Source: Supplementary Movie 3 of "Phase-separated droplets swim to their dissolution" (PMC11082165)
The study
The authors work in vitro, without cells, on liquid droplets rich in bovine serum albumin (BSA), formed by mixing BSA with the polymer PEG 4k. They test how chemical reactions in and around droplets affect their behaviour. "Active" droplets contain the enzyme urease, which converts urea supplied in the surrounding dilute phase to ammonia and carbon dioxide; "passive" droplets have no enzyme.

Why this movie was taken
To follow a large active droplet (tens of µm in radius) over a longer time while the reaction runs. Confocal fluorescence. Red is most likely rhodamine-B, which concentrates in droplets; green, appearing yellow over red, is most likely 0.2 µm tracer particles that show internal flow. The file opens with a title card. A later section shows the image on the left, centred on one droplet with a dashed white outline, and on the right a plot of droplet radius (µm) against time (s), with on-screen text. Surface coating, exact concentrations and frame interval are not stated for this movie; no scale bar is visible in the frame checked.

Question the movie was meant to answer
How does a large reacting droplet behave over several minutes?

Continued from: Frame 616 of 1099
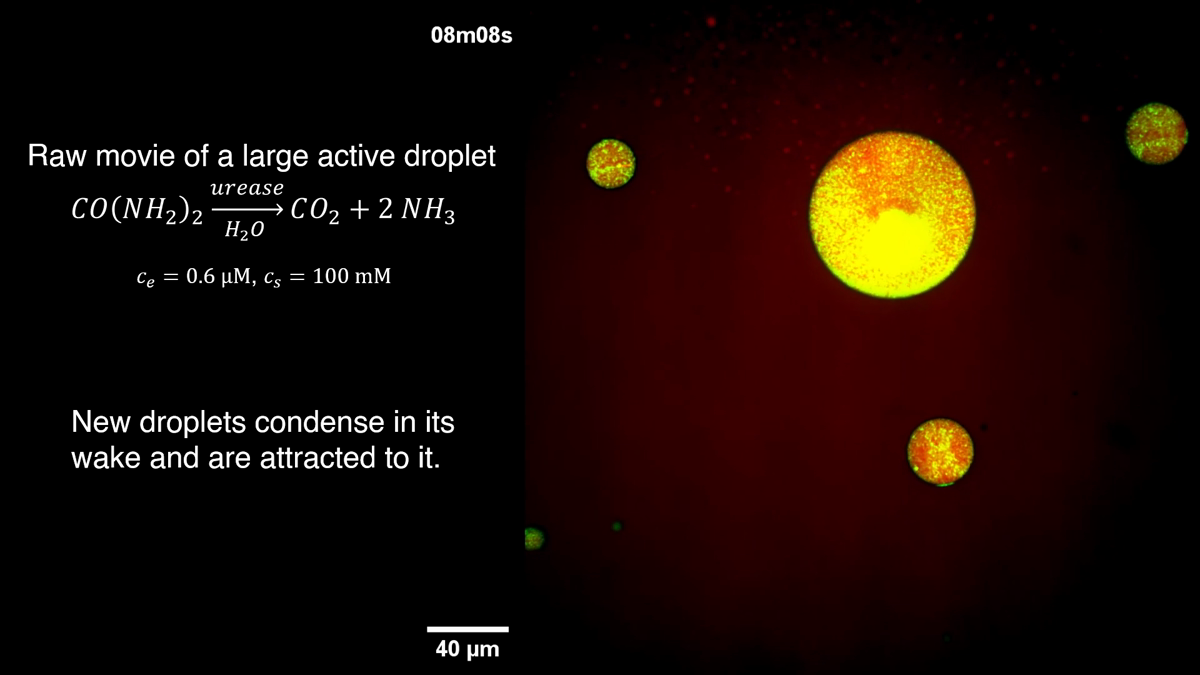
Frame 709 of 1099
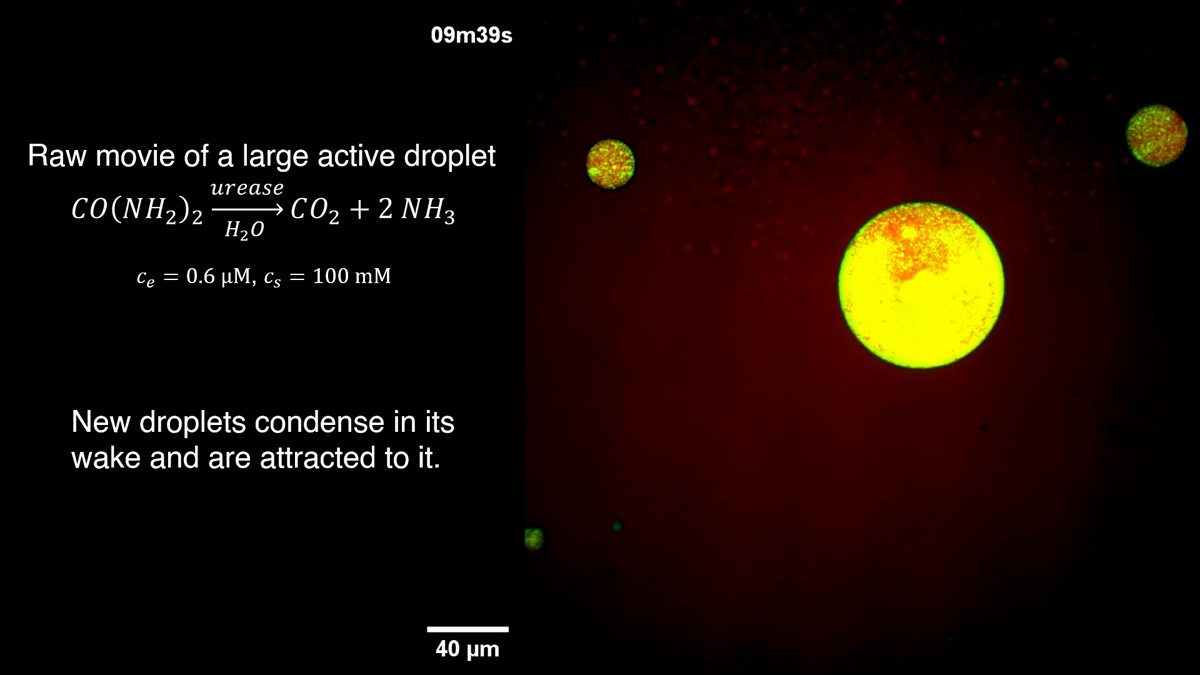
The large droplet and its neighbour pull together and fuse. The neighbour accelerates from about 0.7 to 3 µm/s and closes the 61 µm gap by about 519 s, while the large droplet advances at about 0.6 µm/s. Their mutual approach supports attraction through overlapping product gradients and entrained flow. The neighbour's tracers form streaks along its path, implying internal circulation. At contact the two join, and within about 2 s the outline is round again, with the neighbour's tracer-poorer fluid spread at the leading side.

Propulsion then nearly stalls, at about 0.1 µm/s, before recovering to roughly 0.3 µm/s; fusion may have disrupted the tension gradient. A tracer-poor streak reaches forward along the axis while tracer-rich fluid spreads along both flanks, then mostly fills in. This fits forward central flow with return along the sides, although fusion could also drive it.

Radius falls from about 40.6 to 39.8 µm before contact, dips to about 38.6 µm by 534 s, and recovers to about 40.5 µm by 570 s, what adding the neighbour predicts. Shape relaxation or focus may explain the dip. Fusion has offset the earlier protein loss, and no further net loss shows in the following minute, though this does not prove that dissolution stopped.

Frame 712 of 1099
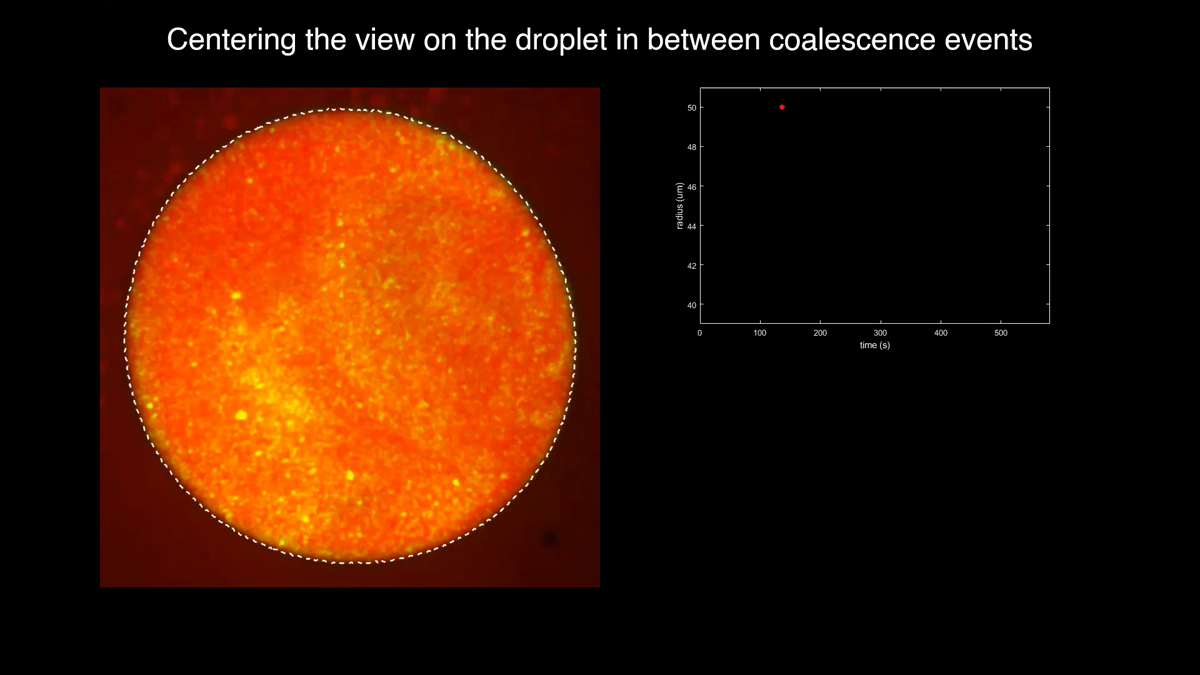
The experiment hasn't moved forward: the movie returns to the same droplet at about 136 s, just after it took up its early neighbours. Its apparent growth and tracer redistribution since the last view are therefore not new events. The authors' first radius reading, 50 µm, is close to my estimate for that time. Their title calls the early events coalescence, matching the fusions seen. Following the droplet between fusions separates protein loss from protein gained by merging. My own readings, from about 49 to just under 40 µm before the late fusion, would mean losing nearly half its volume, which the curve can now test.

Inside, tracers are spread through the protein-rich liquid but concentrate in a patch between the centre and the lower-left, leading side. This is probably the fluid carried forward by the interior stream described earlier, although one time point cannot show flow. Display contrast differs here, so tracer density cannot be compared with the earlier section.

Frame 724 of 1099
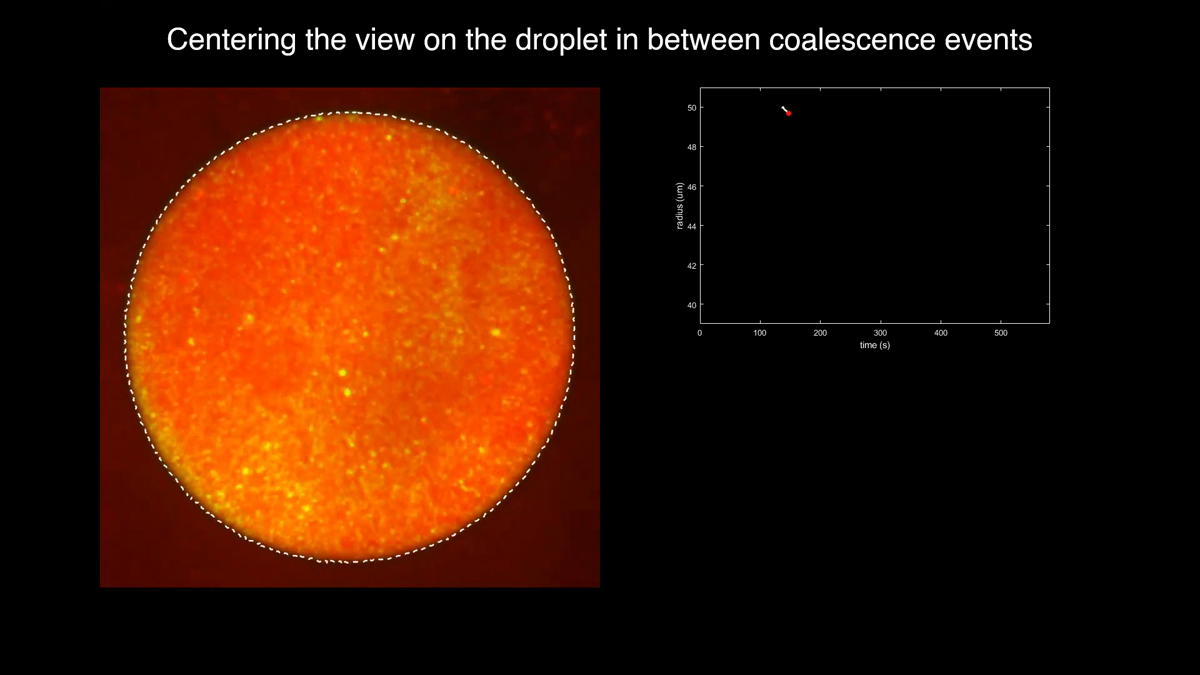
Just after its last early merger, the droplet's interior streams forward, while protein loss is not yet clear. The authors' curve falls from 50 to about 49.7 µm in roughly 12 s, about 2% of volume if the droplet is near-spherical. The third neighbour joined only about 6 s before this section begins, and the outline was still rounding up then, so the fall could be relaxation after fusion or a focus shift as easily as dissolution.

With the view centred on the droplet, its swimming is removed, yet the dense tracer patch still moves about 15 µm toward the lower-left, leading side, roughly 1.2 µm/s. It then spreads near the rim, leaving tracer-poorer fluid around the centre. This confirms flow relative to the droplet itself, as a Marangoni-driven interface would produce. Some tracer-rich fluid remains toward the rear, but I can't follow individual tracers back there, so the return path remains inferred.

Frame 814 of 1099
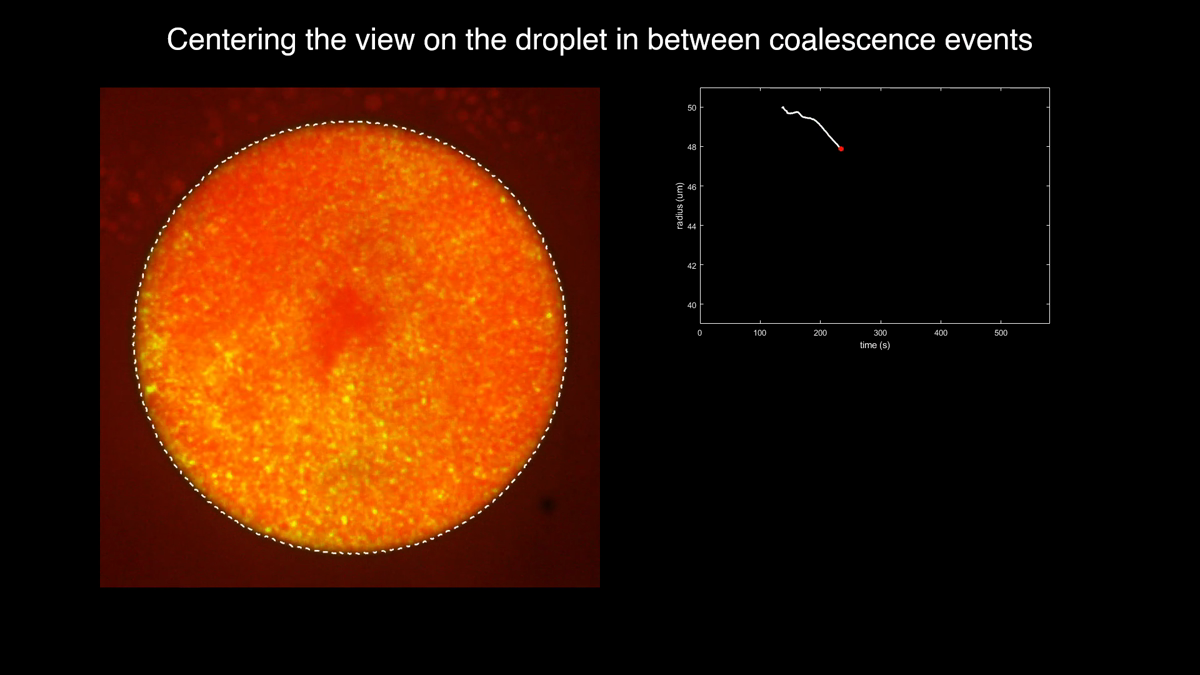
The droplet's protein loss comes in two stages: its radius almost plateaus near 49.4–49.7 µm until about 190 s, then falls steadily at about 0.035 µm/s to 47.9 µm by 235 s. Over the interval it loses about 10% of its volume, if near-spherical. Before its mergers it was already shrinking at about 0.03 µm/s, so the plateau looks more like a pause after fusion than a slow onset of dissolution. Fresh, less alkaline fluid from the neighbours or shape relaxation could cause it, although pH isn't measured.

Meanwhile the interior reorganises. A tracer-poor core is faint by about 160 s, then stays near the centre while bending into an arch and becoming compact again, as tracers fill the leading half. Tracers stream forward from it along the axis at about 1–1.5 µm/s, fan out, and return along both flanks at about 0.4 µm/s. The flow spreads away from the core, so fluid probably wells up there from outside the imaged plane; that explains how the core holds its place while its shape changes. The droplet still swims: a dark spot ahead, if fixed, slips back at about 0.45 µm/s. Protein-rich specks remain near its rear despite that advance, and near ones approach faster than it swims, so they follow.

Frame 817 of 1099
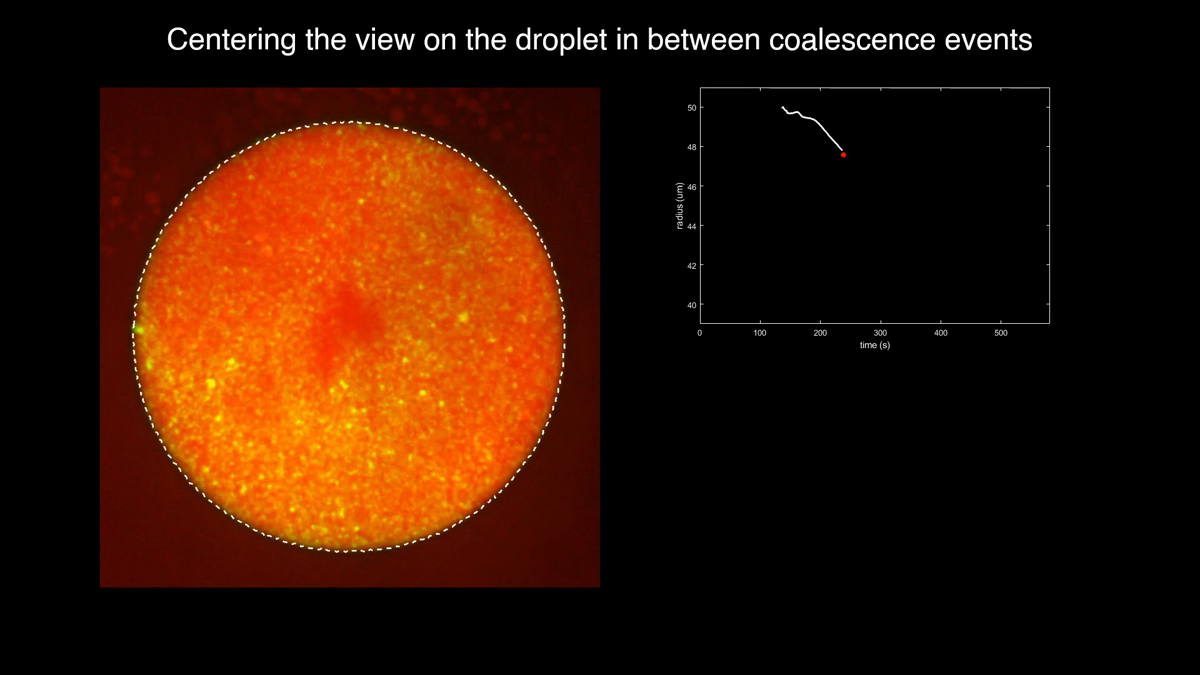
The droplet keeps its internal organisation over these 4 s, and new protein loss is hard to separate from a measurement step. The authors' radius falls from about 47.9 to 47.6 µm. That is roughly twice the recent rate, but it comes as a jump at the time of the field move noted earlier, when the tracer texture and brightness across the droplet also change, so a shift in focus or outline fitting could explain the excess.

The tracer-poor core stays near the centre, with its forward-pointing lobe only slightly changed, and tracers remain dense in the leading half. Tracers ahead of the core stream forward at about 1 µm/s before and after the move, so the core keeps its place while the fluid in it is replaced.

Protein-rich specks persist just behind the trailing side across the move, as real condensed material in the sample should. The dark spot ahead instead vanishes abruptly, so it was probably dust in the imaging path, not something the droplet produced; its earlier slip can still reflect swimming across the field.

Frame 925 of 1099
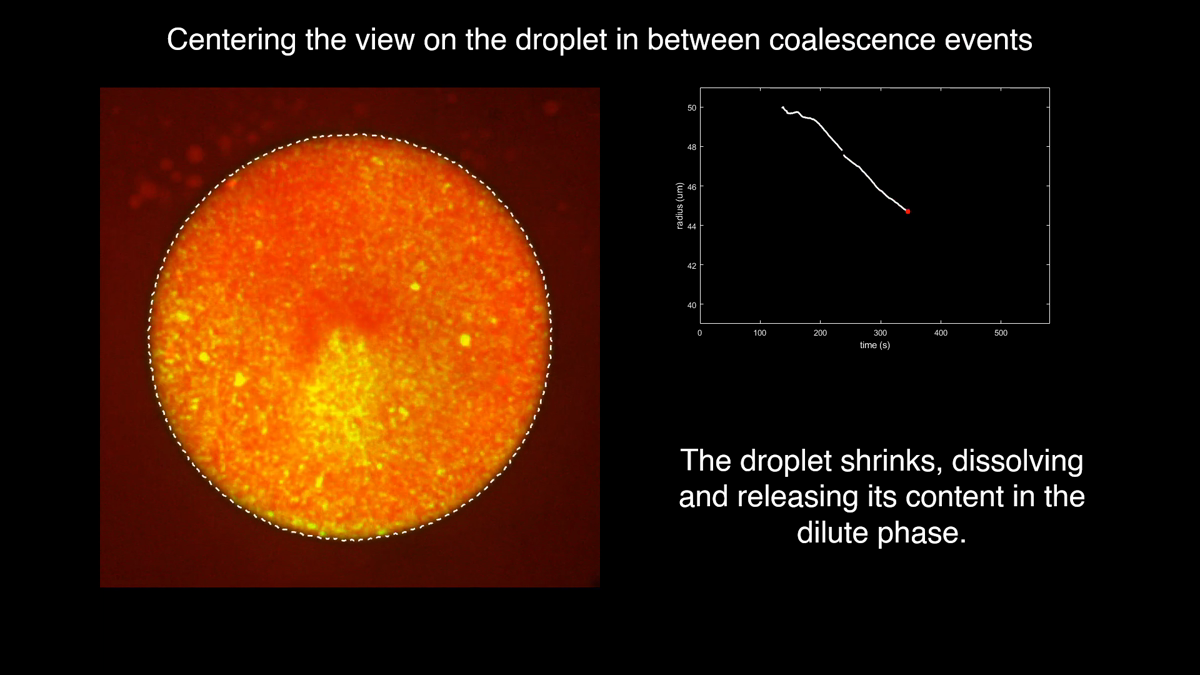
The droplet dissolves steadily from its surface while keeping a round, sharply bounded, rhodamine-rich body, so protein leaves without the condensed phase breaking up. The authors' radius falls from about 47.6 to 44.7 µm in roughly 106 s, near 0.027 µm/s, or about 17% of its volume if near-spherical. Loss no longer accelerates, so ammonia production and escape may now roughly balance.

Inside, tracers first gather faintly just ahead of the tracer-poor core, then become a dense patch that stays there, while the core narrows into an arch around it. Losing 17% of the volume would concentrate retained tracers only about 1.2-fold. Tracers stream forward through the patch at about 1 µm/s and fan apart, so it is a standing feature that is constantly refilled, and its tracer-rich fluid probably enters the plane from above or below. Unlike the early patch, it doesn't sweep to the rim.

The surrounding phase doesn't visibly brighten, but larger protein-rich droplets now lie behind, supporting re-condensation of released BSA followed by growth or fusion.

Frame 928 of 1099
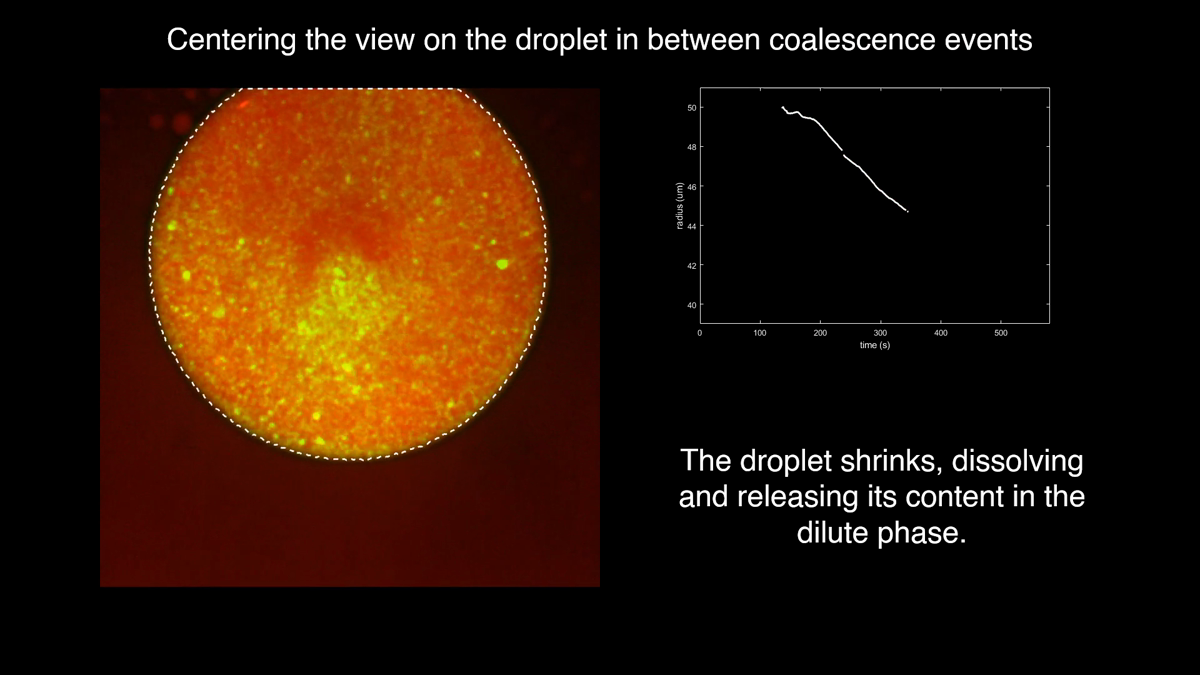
The droplet shows no clear new loss of protein over these few seconds. The authors' curve gains no marked reading, because the moved microscope field cuts off the droplet's rear, and the outline, only about 1–2% narrower, could reflect focus or that cropping. Swimming can't be measured in this view.

The interior keeps its organisation across the move: the tracer-poor arch still lies just behind the centre, with the dense tracer patch ahead of it. The tracer signal disappears and returns within moments, so the channels were briefly out of step during the move; tracers were not expelled. Several bright tracer clusters may lie farther out on both flanks than before, by roughly 3–8 µm. If they are the same clusters, fluid is spreading sideways from the axis, as the outward part of a circulation loop would, but a focal shift could do the same.

Protein-rich droplets remain off the rear left flank; most of the wake is now out of view.

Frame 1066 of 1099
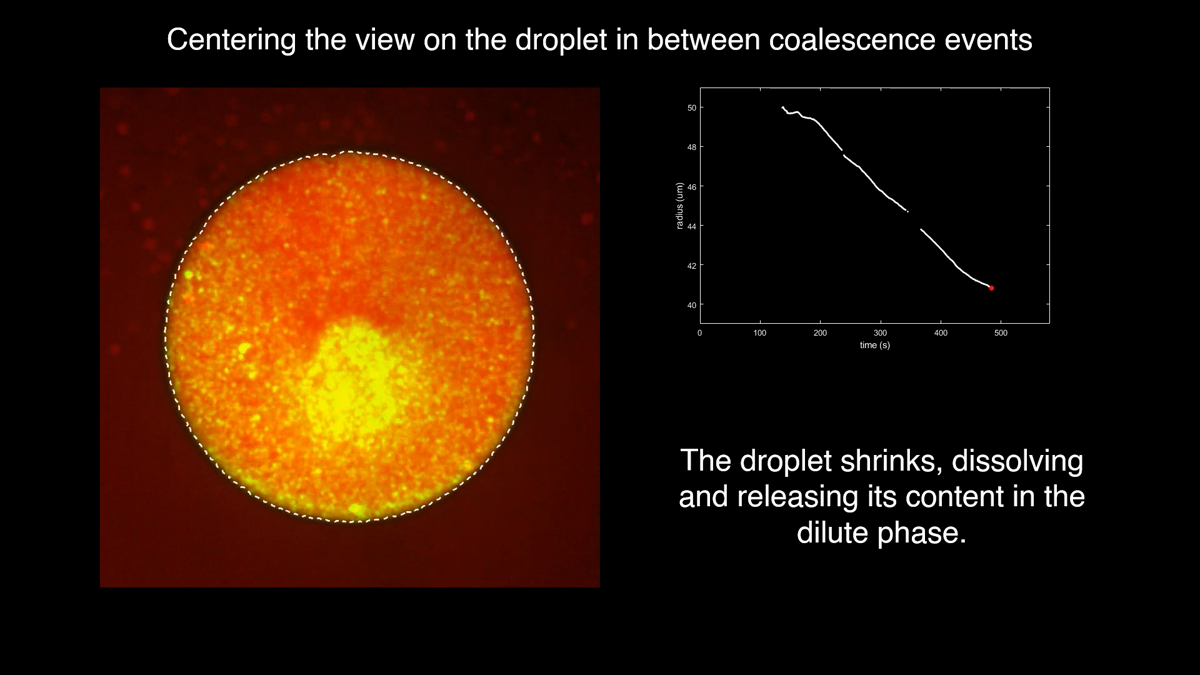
The droplet keeps losing protein, but more slowly. The authors' radius falls from 43.8 to 40.8 µm between about 367 and 485 s, slowing from roughly 0.03 to 0.015 µm/s after about 450 s. Since 136 s it has shed about 46% of its volume, if near-spherical, while staying round and rhodamine-rich, which supports the authors' reading of surface dissolution. With less reacting volume, it may make less ammonia and so destabilise condensed BSA less; urea depletion or protein building up outside could also slow the loss.

Inside, the leading tracer patch thins as the tracer-poor core compacts and stretches forward by about 440 s, then returns denser than before as the core pulls back into a thin arch. The forward stream along the axis eases from about 1.2 to 0.9 µm/s while the patch is thin and recovers as it returns, so the circulation fluctuates. The rise in tracers far exceeds what shrinkage alone would give. Flow in this plane spreads rather than converges, so tracer-rich fluid probably enters from above or below, although focus could contribute.

Re-condensed protein droplets persist behind the trailing edge, while none is evident ahead.

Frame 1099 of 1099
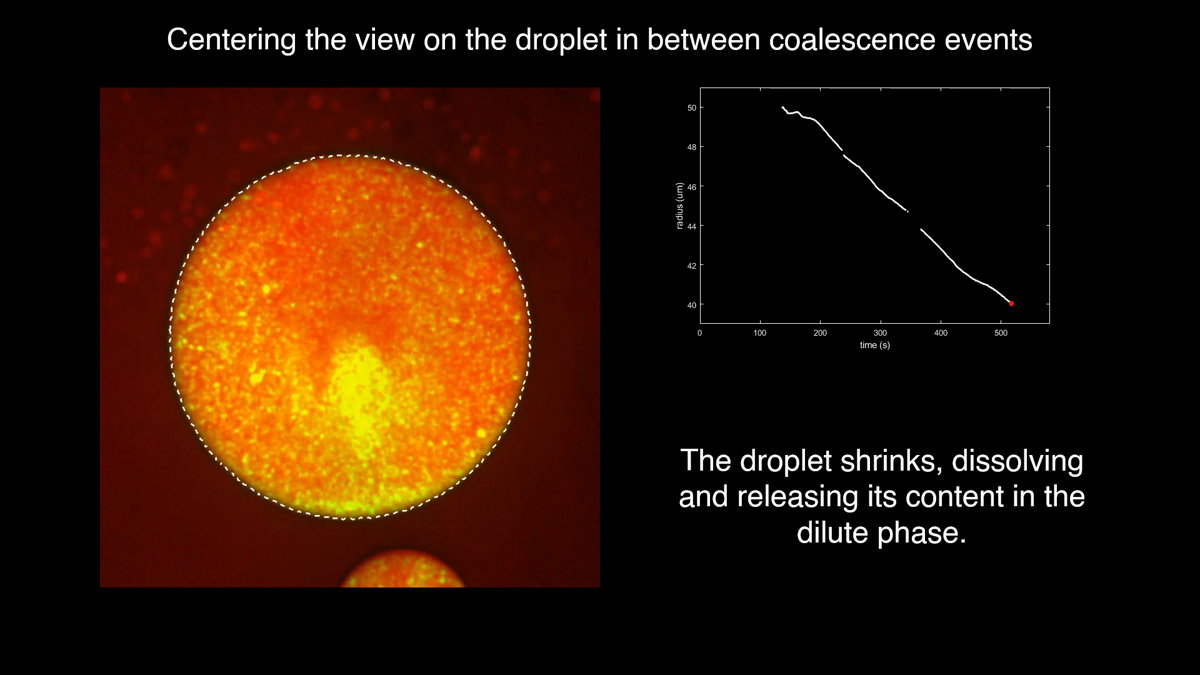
The droplet keeps losing protein until a neighbour rushes in, ending the authors' curve just before the fusion seen earlier. Its radius falls from 40.8 to about 40.0 µm in roughly 32 s. At about 0.025 µm/s, and steepening near the end, this shows that the slowing I reported was temporary, so shrinking reacting volume, urea depletion or protein build-up need not explain it. Since 136 s the droplet has shed about half its volume, if near-spherical, although no passive control here ties that loss to urease.

Inside, the leading tracer patch narrows from roughly 21 to 12 µm and ends streaked forward, while tracers build up along the leading rim. Tracers run forward along the axis at about 1.4 µm/s, spread at the front and return along both flanks, which would explain both changes, but the focus could have shifted.

The neighbour appears only at the end, within about 7 µm, closing at more than 1 µm/s. This fits the accelerating mutual attraction already inferred; contact falls just after this section ends.

